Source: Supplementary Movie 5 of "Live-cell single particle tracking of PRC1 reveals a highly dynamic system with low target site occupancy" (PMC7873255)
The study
The authors use genome editing and single particle tracking to examine how the chromatin regulator PRC1 interacts with chromatin in live mouse embryonic stem cells.

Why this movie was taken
It is an example of the slowest of three tracking modes (about 0.033 Hz), used alongside faster 67 Hz and 2 Hz imaging. Both copies of the gene for RING1B, a core PRC1 subunit, carry a HaloTag, labelled with the photoactivatable dye PA-Halo-JF549. Some dye molecules were activated with 405 nm light before filming, then imaged with weak 561 nm light on a HILO (inclined light sheet) microscope. Single greyscale panel, cropped to a region containing cells; no separate marker outlines the nuclei. Each exposure lasts 1 s, so molecules that move during it blur while those that stay put form compact spots. Dye molecules can also go dark by photobleaching or leave focus. No drug treatment is stated. One frame every 30 s, 30 frames, printed clock 0 to 870 s. Scale bar 5 µm.

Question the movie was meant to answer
For how long can individual RING1B-HaloTag molecules be followed at one place under these imaging conditions?

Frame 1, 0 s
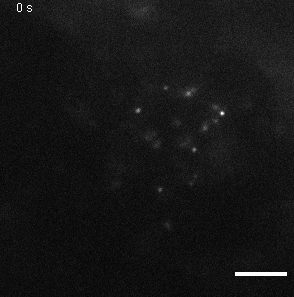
RING1B is the catalytic core of PRC1, which in mouse embryonic stem cells places ubiquitin on histone H2A lysine 119 and helps keep developmental genes silent. From other work, its partner subunits bring it to chromatin: CBX proteins read H3K27 methylation, and KDM2B in variant complexes binds unmethylated CpG islands. Each complex is thought to alternate between diffusing through the nucleoplasm and engaging chromatin, so how long it stays bound limits how long one complex can act at a target. Both RING1B alleles carry the HaloTag, but only a few activated molecules glow, so the visible ones are a small sample of the pool.

At time 0, about half a dozen RING1B molecules form compact spots, meaning they stayed nearly still for the 1 s exposure, as expected of chromatin-bound protein. They lie within a region roughly 10 to 13 µm across, probably one nucleus, though its border is unmarked. Fainter, wider patches nearby could be bound molecules out of focus or molecules moving during the exposure. The brightest spot may hold more than one dye, or simply be best focused. One frame cannot give a binding time; later loss of a spot could mean unbinding, bleaching or leaving focus.

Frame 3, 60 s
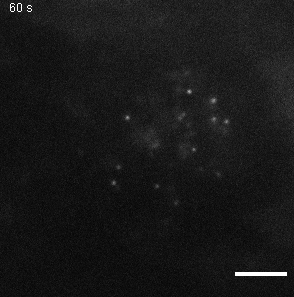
Over this minute, a few RING1B molecules probably stay bound to chromatin while the occupants of other sites turn over. One compact spot in the centre-right of the presumed nucleus stays within about 0.3 µm at 0, 30 and 60 s. A spot near the lower edge does much the same, drifting under half a micrometre, as expected if its chromatin jiggles or the nucleus shifts slightly. Two more places stay occupied, though there the signal changes shape or brightness, so a second molecule could have replaced the first.

The brightest spot is gone from its place by 30 s, as are two others. By 60 s, compact spots appear at places empty before, including along the lower left. These could be activated RING1B molecules binding from the nucleoplasm or drifting into focus. The number of compact spots has not fallen, so bleaching has not yet depleted the visible pool. With 30 s unseen between exposures, unbinding and rebinding nearby would go unnoticed.

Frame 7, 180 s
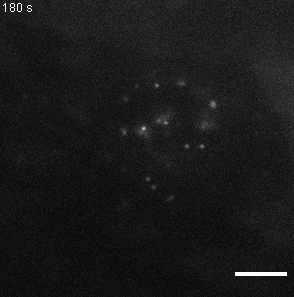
Most visible RING1B molecules change over these two minutes, but at least one probably stays bound to chromatin throughout. The centre-right molecule forms a compact spot at every exposure, making about 180 s since the start, although rebinding or replacement nearby between exposures cannot be excluded. It creeps about 0.7 µm. Up to 120 s, a closely spaced pair near the right edge shifts in much the same direction while keeping its spacing, so probably the nucleus or its chromatin moves and carries bound RING1B along.

Other stays look shorter. That pair is no longer resolved by 150 s, one very bright spot appears only at 120 s, and another on the left is present at 150 and 180 s. The lower-edge molecule blurs at 150 s and is compact again at 180 s, perhaps after leaving focus or being replaced.

Compact spots become sparse at 150 s and are plentiful again at 180 s, so bleaching has still not exhausted the visible pool.

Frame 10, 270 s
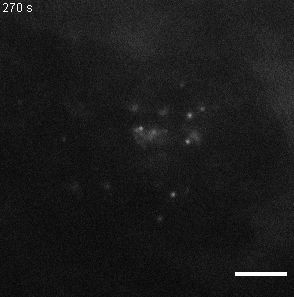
Two RING1B molecules probably stay chromatin-bound through these 90 s while most others turn over. One, at centre-left, and one at centre-right each form a compact spot at all four exposures and wander less than about half a micrometre, within what jiggling chromatin could produce. The centre-left one lies about 0.3 µm from the left-side spot first seen at 150 s, so its stay is probably about 120 s already. The centre-right one is probably the molecule followed since the start, which would make its stay about 270 s. However, its spot is wider and about twice as bright at 210 s, as if a second molecule overlapped it, and a neighbour lay about 1.5 µm away at 180 s and 1 µm away at 240 s, so replacement remains possible.

The lower-edge site, occupied on and off since 0 s, holds a compact spot at 180 and 210 s, softens at 240 s and is empty by 270 s. If one molecule was there throughout, it stayed about 210 s, but the blur at 150 s leaves that uncertain.

Other stays are shorter. Several compact spots appear along the right side at 240 s, and most are gone by 270 s. One nearby spot lies almost 0.9 µm from its 210 s position at 240 s, while the two persistent molecules barely move, so a new molecule binding nearby is as likely as one moving.

The broad glow beside the centre-left molecule at 270 s may be moving or out-of-focus RING1B. Compact spots remain common, so bleaching has not emptied the visible pool.

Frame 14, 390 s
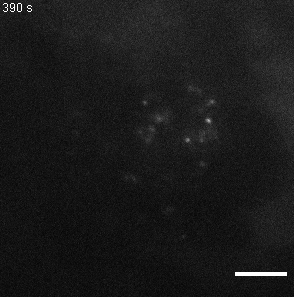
One RING1B molecule probably remains chromatin-bound through these 120 s while its neighbours turn over. The centre-right molecule is compact at every exposure and wanders only about 0.3 µm. If it is the one followed since the start, it has now been seen for about 390 s, although unseen rebinding or replacement remains possible. Its chromatin may hold several PRC1 contacts, but nothing here identifies the site.

The centre-left molecule's clear stay probably ends after 300 s, having begun at 150 s, so about 150 s. At 330 s only a weak spot is left within 0.5 µm of its place, and the nearest bright compact spot lies about 1.1 µm away, while the centre-right molecule barely moves, so nuclear drift does not explain the jump. At 360 s a modest compact spot sits about 0.5 µm from the 300 s position; it could be the same molecule back in focus, or another one binding nearby. By 390 s only weak, diffuse signal remains there.

Other molecules have shorter visible stays: one below the centre appears only at 360 s, and the brightest right-side spot at 390 s occupies a place without a compact spot at 360 s. Unbinding, bleaching and focus loss could all contribute. Compact spots are fewer at 390 s than at 330 s, but their number has fluctuated before, so this does not yet show depletion.

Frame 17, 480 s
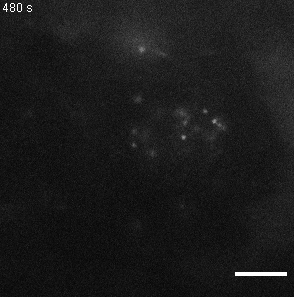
The centre-right RING1B molecule probably remains bound to chromatin, while most other visible binding still turns over within one or two exposures. It stays compact throughout these 90 s, which would extend its stay to about 480 s if it is the molecule followed since the start. It wanders over roughly 0.7 µm, more than in the previous interval, so chromatin or nuclear movement may carry it along. Another spot lies only about 0.8 µm away at 450 s, so replacement is harder to exclude.

Two compact neighbours appear above it at 420 s, then give way to blurred signal. The brightest right-side molecule from 390 s is no longer compact at 420 s; the spots there at 450 and 480 s lie within about 0.4 µm of each other and could be one newly bound molecule.

Another spot appears at 450 s and persists at 480 s, about 9.5 µm from the centre-right molecule and within a diffuse glow. It may be RING1B in a neighbouring nucleus, or several molecules close together, though the glow itself could be autofluorescence. Activated dye clearly remains.

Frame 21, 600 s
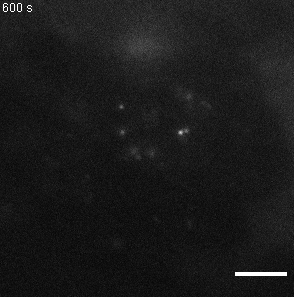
One RING1B molecule probably remains bound to chromatin, possibly making its stay about 600 s, while sites around it keep changing occupants. The centre-right molecule is compact at every exposure and wanders about 0.6 µm. From 570 s a second molecule is resolved about 0.6 to 0.7 µm away, so its identity is less secure: both lie about 0.4 µm from the 540 s position. The brighter one is only the likelier continuation. It is also brighter than in most earlier exposures, without being wider, so it may be better focused, carry a second dye close by, or be a different molecule. Two nearby molecules could reflect clustered PRC1 sites, but chance is enough.

A softer spot below the centre, already present at 480 s and well above the earlier lower-edge site, stays within about 0.3 µm throughout, consistent with RING1B bound slightly out of focus for about 120 s. Lower down, two compact spots appear at 510 s; one site still holds a spot about 0.4 µm away at 540 s, and both are empty by 570 s. Right-side stays look shorter: the brightest molecule at 480 s is gone from its place by 510 s, and different places are occupied afterward.

The molecule within the upper glow lies about 0.8 µm away at 540 s, so it shifted or was replaced. By 570 s only diffuse glow remains, and unbinding, bleaching or defocus could explain its loss.

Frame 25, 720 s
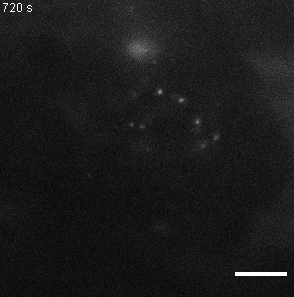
The longest RING1B stay probably ends here. The centre-right molecule is compact at 630 s, within about 0.2 µm of the brighter spot at 600 s and at its brightest so far, but no compact spot remains there from 660 s. If it is the molecule followed since the start, it was visible for about 630 s, although unseen replacement remains possible. A lower-left molecule moves less than 0.1 µm between 630 and 660 s, so nuclear drift does not explain the loss. Unbinding, bleaching or local focus loss could, so 630 s is not a measured residence time.

Its 600 s neighbour was probably replaced: the second spot at 630 s lies about 1.2 µm from it. The softer spot below the centre is still there at 660 s, about 180 s after it was first seen, and is gone by 690 s.

A right-side molecule, compact at 690 and 720 s within about 0.1 µm, is probably a new binding event about 1.7 µm from the lost site. Compact spots are sparse at 690 s but about seven are visible at 720 s, so activated RING1B remains. The upper glow becomes brighter and more concentrated by 720 s without a clear compact spot, as if material rich in RING1B, or an autofluorescent body, were nearing focus.

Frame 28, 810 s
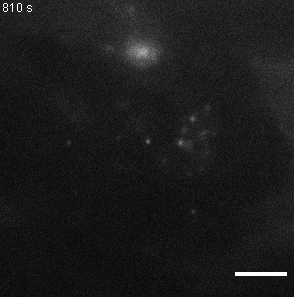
One RING1B molecule on the right probably stays chromatin-bound while most neighbours turn over, and the site of the 630 s track stays empty. The right-side molecule, first seen at 690 s, is compact again at 720, 750, 780 and 810 s, which would make its stay about 120 s so far. From 720 s it moves 0.3 to 0.4 µm between exposures, about 0.8 µm over its range. Another molecule lay about 1 µm away at 750 s, so replacement is possible. At the right edge, a second molecule seems to last from 720 to 780 s, with no compact spot there at 810 s. Between 750 and 780 s the two move in different directions, suggesting local chromatin motion or replacement rather than whole-nucleus drift alone.

Shorter stays dominate: both upper molecules from 720 s are gone by 750 s. A centre-left spot at 810 s lies about 0.5 µm from one seen at 750 s, with nothing compact between them at 780 s, so it is either a new binding event or a return to focus. Only about three compact spots are clear at 810 s, within earlier fluctuations.

The upper glow keeps brightening, with compact signal inside it at 750 and 780 s. Bleaching alone would dim it, so material is probably moving into the illuminated plane. RING1B in a neighbouring nucleus would fit, but so would an autofluorescent body; its core is only 2 to 2.5 µm wide at half height.

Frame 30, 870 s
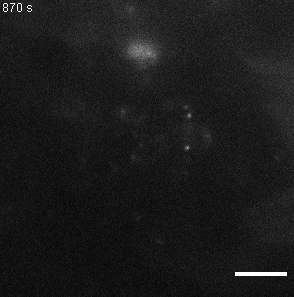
RING1B turnover continues to the end, with one upper-right molecule probably staying chromatin-bound. It is compact at 810, 840 and 870 s, shifting about 0.4 µm and then 0.1 µm. If it is the molecule followed since 690 s, its visible stay reaches 180 s, over a net shift of about 1 µm, and is cut off by the end of filming.

The two other bright molecules at 810 s leave no compact spot in place at 840 s. By 870 s a compact spot about 0.8 µm from one of those sites suggests new binding or a return to focus. Activated RING1B thus remains visible after 870 s.

The upper glow dims by about a third at 840 s, then partly recovers at 870 s with little change in width, so its steady brightening has stopped. Its bright core is only 2 to 2.6 µm wide at half height, small for a whole nucleus: a nuclear cap or an autofluorescent body would fit.

The longest candidate stay remains about 630 s, while most last one or a few exposures; bleaching, focus loss and unseen replacement prevent reading either as true residence time.

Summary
RING1B, the catalytic core of PRC1, modifies H2A on chromatin to help keep developmental genes silent. From other work, each complex alternates between diffusing and binding. This movie samples the few RING1B molecules carrying activated dye; compact spots show those nearly still for 1 s, presumably bound to chromatin.

Throughout filming, most visible molecules turned over within one or a few exposures; the brightest at 0 s was gone by 30 s. A few stayed much longer. A centre-right molecule could be followed from 0 to 630 s and was lost by 660 s. A centre-left molecule lasted from 150 to about 300 s, a lower-edge site was occupied on and off from 0 to 210 s, a soft spot below the centre lasted from 480 to 660 s, and one on the right from 690 s to the end. Long-lasting molecules wandered only tenths of a micrometre between exposures, as expected on moving chromatin, but this added up: about 2 µm for the centre-right one and 1 µm for the last right-side one, both up and to the left. The nucleus may have drifted or turned slowly.

New spots kept appearing, through binding, entry into focus or, less likely as deliberate activation had ended, late dye activation. Clear compact spots fell from about seven per exposure in the first 300 s to about three in the last 300 s, so bleaching probably contributed.

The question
The movie answers this partly. Most molecules are visible at one place for a single exposure, a few for several. Some last about 150 to 180 s, the right-side one cut off by the end of filming. The longest candidate, at centre-right, spans about 630 s, seen in 22 exposures in a row.

When the order of exposures is shuffled, chains of spots linked at the same spacing never exceed 10 exposures, so unrelated spots falling in line by chance are a poor explanation for 22. Rebinding or replacement at the same site during the 30 s gaps would still be invisible. Identity is least secure at 180 to 300 s, at 450 s and from 570 s, when neighbours lay close, and the spot is brighter from 510 s. It was already bound at 0 s, and bleaching or focus loss could have ended the track. This is therefore a trackable duration, not a measured residence time.

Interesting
Short and very long stays occur in the same presumed nucleus. In mouse embryonic stem cells the stably bound fraction of the PRC1 subunit CBX7 was reported to last about 7 s [PMC5056789], far less than one gap here, so frequent turnover is expected and sampling every 30 s picks out the rare long stays. Some sites or PRC1 subtypes may hold RING1B more stably, but one long track could also be repeated rebinding or replacement. I am fairly sure of the contrast, not its cause. Many tracks corrected with HaloTag-H2B, then CBX or PCGF mutants, would test this.

Compact spots in the lower part of the presumed nucleus fell from two to five per exposure in the first two minutes to at most one after 540 s, a steeper loss than higher up. The nucleus may have tilted or shifted in depth, which would also shorten tracks; bleaching or chance is possible. I am fairly sure of the pattern. A nuclear marker with z-stacks would decide.

The glow above the presumed nucleus strengthened and narrowed up to 810 s despite continued illumination, as expected of something coming into focus. It may be RING1B-rich material in a neighbouring cell or an autofluorescent body. I am confident of the brightening but unsure of its source. Unlabelled or untagged control cells and a DNA stain would distinguish these.

